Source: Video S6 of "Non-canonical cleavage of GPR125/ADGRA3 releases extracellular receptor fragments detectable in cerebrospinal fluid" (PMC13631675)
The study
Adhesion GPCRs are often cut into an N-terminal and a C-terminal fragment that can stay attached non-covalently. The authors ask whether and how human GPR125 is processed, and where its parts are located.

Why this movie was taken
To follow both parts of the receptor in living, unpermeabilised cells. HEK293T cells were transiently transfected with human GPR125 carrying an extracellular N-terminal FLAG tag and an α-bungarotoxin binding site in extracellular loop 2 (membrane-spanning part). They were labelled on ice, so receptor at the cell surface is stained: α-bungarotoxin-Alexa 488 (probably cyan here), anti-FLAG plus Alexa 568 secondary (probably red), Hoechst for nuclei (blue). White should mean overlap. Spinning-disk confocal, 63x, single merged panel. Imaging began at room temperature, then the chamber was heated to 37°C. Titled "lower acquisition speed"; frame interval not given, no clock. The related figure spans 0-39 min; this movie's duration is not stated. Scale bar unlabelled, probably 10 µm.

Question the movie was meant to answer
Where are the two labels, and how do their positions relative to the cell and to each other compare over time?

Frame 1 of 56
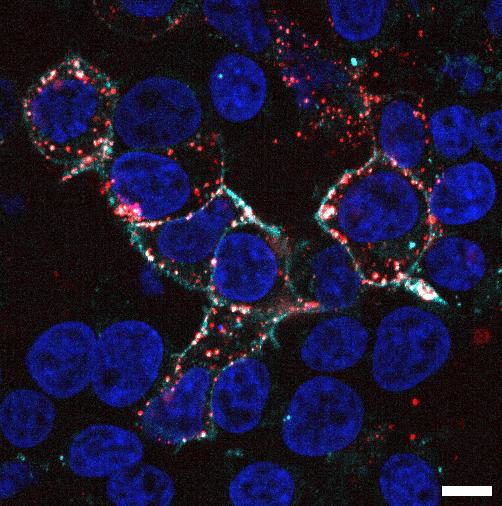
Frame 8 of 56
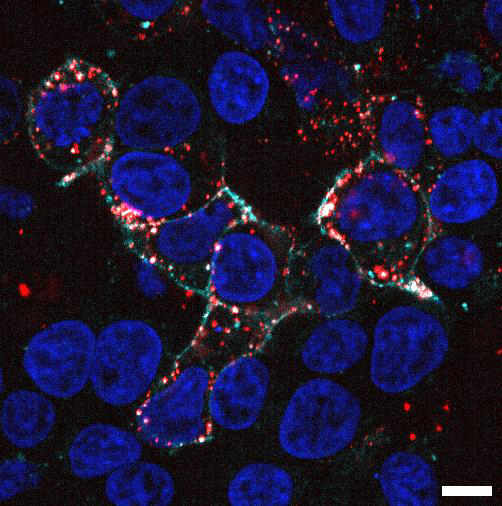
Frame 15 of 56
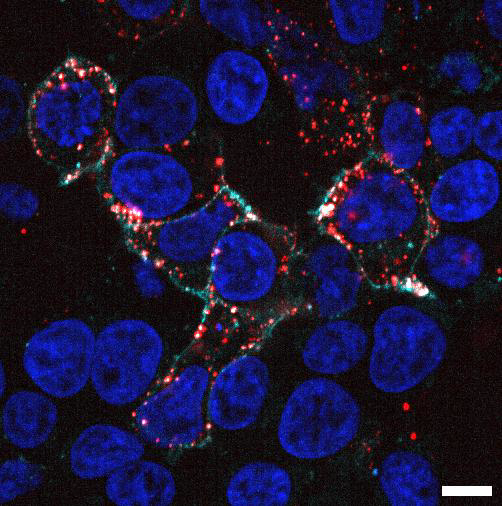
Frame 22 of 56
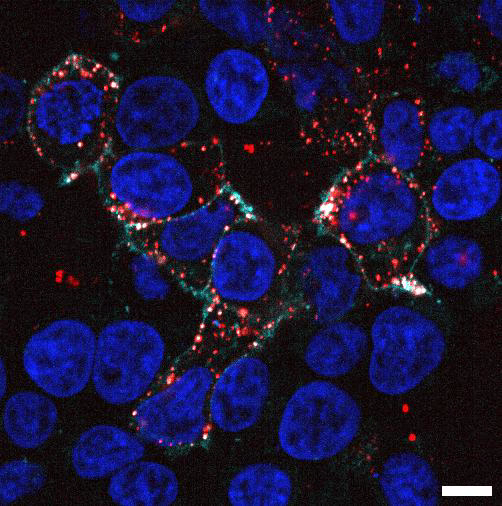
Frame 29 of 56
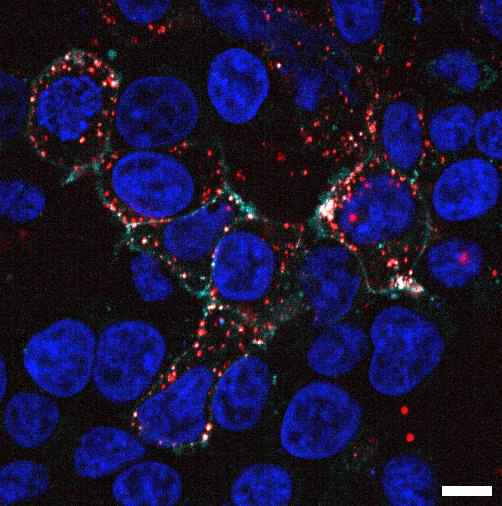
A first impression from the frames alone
One membrane stretch loses N-terminal label but keeps membrane-spanning label, twice. Seen: FLAG beads leave this flank between frames 4 and 8 and larger FLAG-rich spots appear just inside. The notes put the loss at nearly half of FLAG against about a fifth of bungarotoxin. A few beads return and are lost again by frame 29, while the bungarotoxin line continues. Established: bivalent antibodies can drive receptor clustering and uptake. Inference: N-terminal fragment, or antibody-clustered receptor, is sorted away from bungarotoxin-labelled receptor at this site. The repeat argues against a single labelling artefact, but whole-field overlap barely changes, so this is a local event.

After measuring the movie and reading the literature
One uneven label loss; fragment separation not shown
On one edge of one cell the outer-part label drops much more than the membrane-part label, once and not twice, but both drop and some spots just inside carry both labels, so this movie cannot tell whether the two receptor parts separated there.

The tests that would settle this, monovalent labelling, a cleavage-resistant receptor, z-stacks and simultaneous two-colour imaging, are not available in these movies. The two measurements that could substitute came out mixed. The conclusion is therefore narrow and concerns one flank of one cell.

Seen: between frames 4 and 8 the lower flank loses 69% of its N-terminal FLAG signal and 28% of its membrane-spanning bungarotoxin signal. The contrast survives 81 choices of mask and frames, and drift and bleaching are too small to cause it. It happens once. After frame 10 the FLAG stays low and flickers, and it is no lower at frame 29 than at frame 22, so the argument from a repeat falls.

What left? Before the loss, 8 of 11 FLAG beads on the membrane have a bungarotoxin partner, and the bungarotoxin beads fade too. Large spots just inside in frames 6, 8 and 9 are bright in both labels. This fits double-labelled clusters leaving while a smoother bungarotoxin layer stays; FLAG then loses more in proportion.

Against this reading, only 6 of 19 inside FLAG spots in frames 6-9 have a partner, and the material gained inside at frame 7 is richer in FLAG than the material lost in all 27 settings. At frame 8 it is poorer in all 27, and at frames 7-9 averaged it is richer in 12 of 27. The inside was FLAG-rich beforehand (2 of 14 paired), so unpaired spots are not shown to come from this event. Signal in the region is not conserved, so objects also cross the focal plane. I put shared clusters at about 50%, separation at this site at 25% and movement without uptake at 20%.

Local drops of this kind are common: 83 windows in this field and 20 in the paper's other field, against 45 and 9 in reversed play. FLAG thus tends to leave more than it returns in both fields, in line with the paper and with slow fading.

The paper already reports that the labels start together, enter cells and move apart, with FLAG mostly in vesicles and bungarotoxin mostly at the membrane. Figure S3 gives fluorescent-protein support. The staining used a bivalent antibody plus secondary; crosslinking drives uptake of another receptor, and this receptor is reported to internalize on its own. Neither cause was tested here. The image of Figure 2 could not be opened.

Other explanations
1. Fragments separate here, FLAG going in and BTX staying (about 25%). For: unequal loss; frame-7 budget 27 of 27; 13 of 19 inside FLAG spots unpaired; paper's general claim; Figure S3B with fluorescent-protein tags shows NTF puncta apart from CTF in non-permeabilised cells. Against: frame-8 budget 0 of 27; the brightest spots in frames 6, 8 and 9 are dual; inside pairing does not drop with the event (2 of 14, then 6 of 19).

2. Beads move out of plane or along the membrane without uptake (about 20%). For: single plane, non-conserved totals, unknown interval. Against: coincident large spots 10-15 px inside in frames 6-9.

3. Bleaching or drift alone (under 5%). Whole-field red falls about 1% from frame 1 to 7; drift under 1 px.

4. Sequential colour acquisition offsets moving vesicles: could lower the pairing count and explain frame 7; frame timing is not given, so not testable. Raising the match radius to 5 px did not raise inside pairing (6 of 19).

5. FLAG-positive antibody aggregates, not receptor: free red debris is present in both fields; cannot be excluded for unpaired spots.

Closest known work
Nearest: PMC13631675 (source; opened). Same receptor, tags and trend (FLAG inside, BTX at the membrane). Left as new: only a frame-by-frame account of 1 flank, which does not show a mechanism.
PMC12059339 (opened, passages): cites earlier work that ADGRA3 internalizes constitutively, clathrin-mediated and beta-arrestin-independent; no two-fragment imaging in the passages read.
PMC9133650 (opened, passages): antibodies to the GPR133 N-terminus increase signalling, and NTF-antibody complexes in medium were examined; different receptor and readout.
PMC3934987 (opened, passages): quantum-dot crosslinking drives clathrin-mediated acetylcholine-receptor uptake; different receptor and label.
Not opened, abstract openings only: PMC4700114 and PMC7463352 (crosslinking or clustering triggers uptake), PMC12300799 (latrophilin-1 fragments behave as independent surface proteins).

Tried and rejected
My first version said the loss was explained by both labels leaving together, on a budget pooled over settings dominated by frame 8. Per-frame budgets disagree, so I withdrew that. Its spot list used a 7x7 BTX maximum that let two FLAG spots share one BTX spot; one-to-one matching cut inside pairing to 6 of 19. Coarse 30-px tiles found no selective loss, but they also missed the flank, so that null does not count. The first sliding scan gave 86 and 23 windows; after removing one-frame debris 83 and 20, with 45 and 9 on reversed play. Whole-field pairing fell from 61% (control 25%) to 42% (control 13%) over the movie, compatible with the paper's separation or with bleaching. Second loss rejected by tracing the moving ridge.

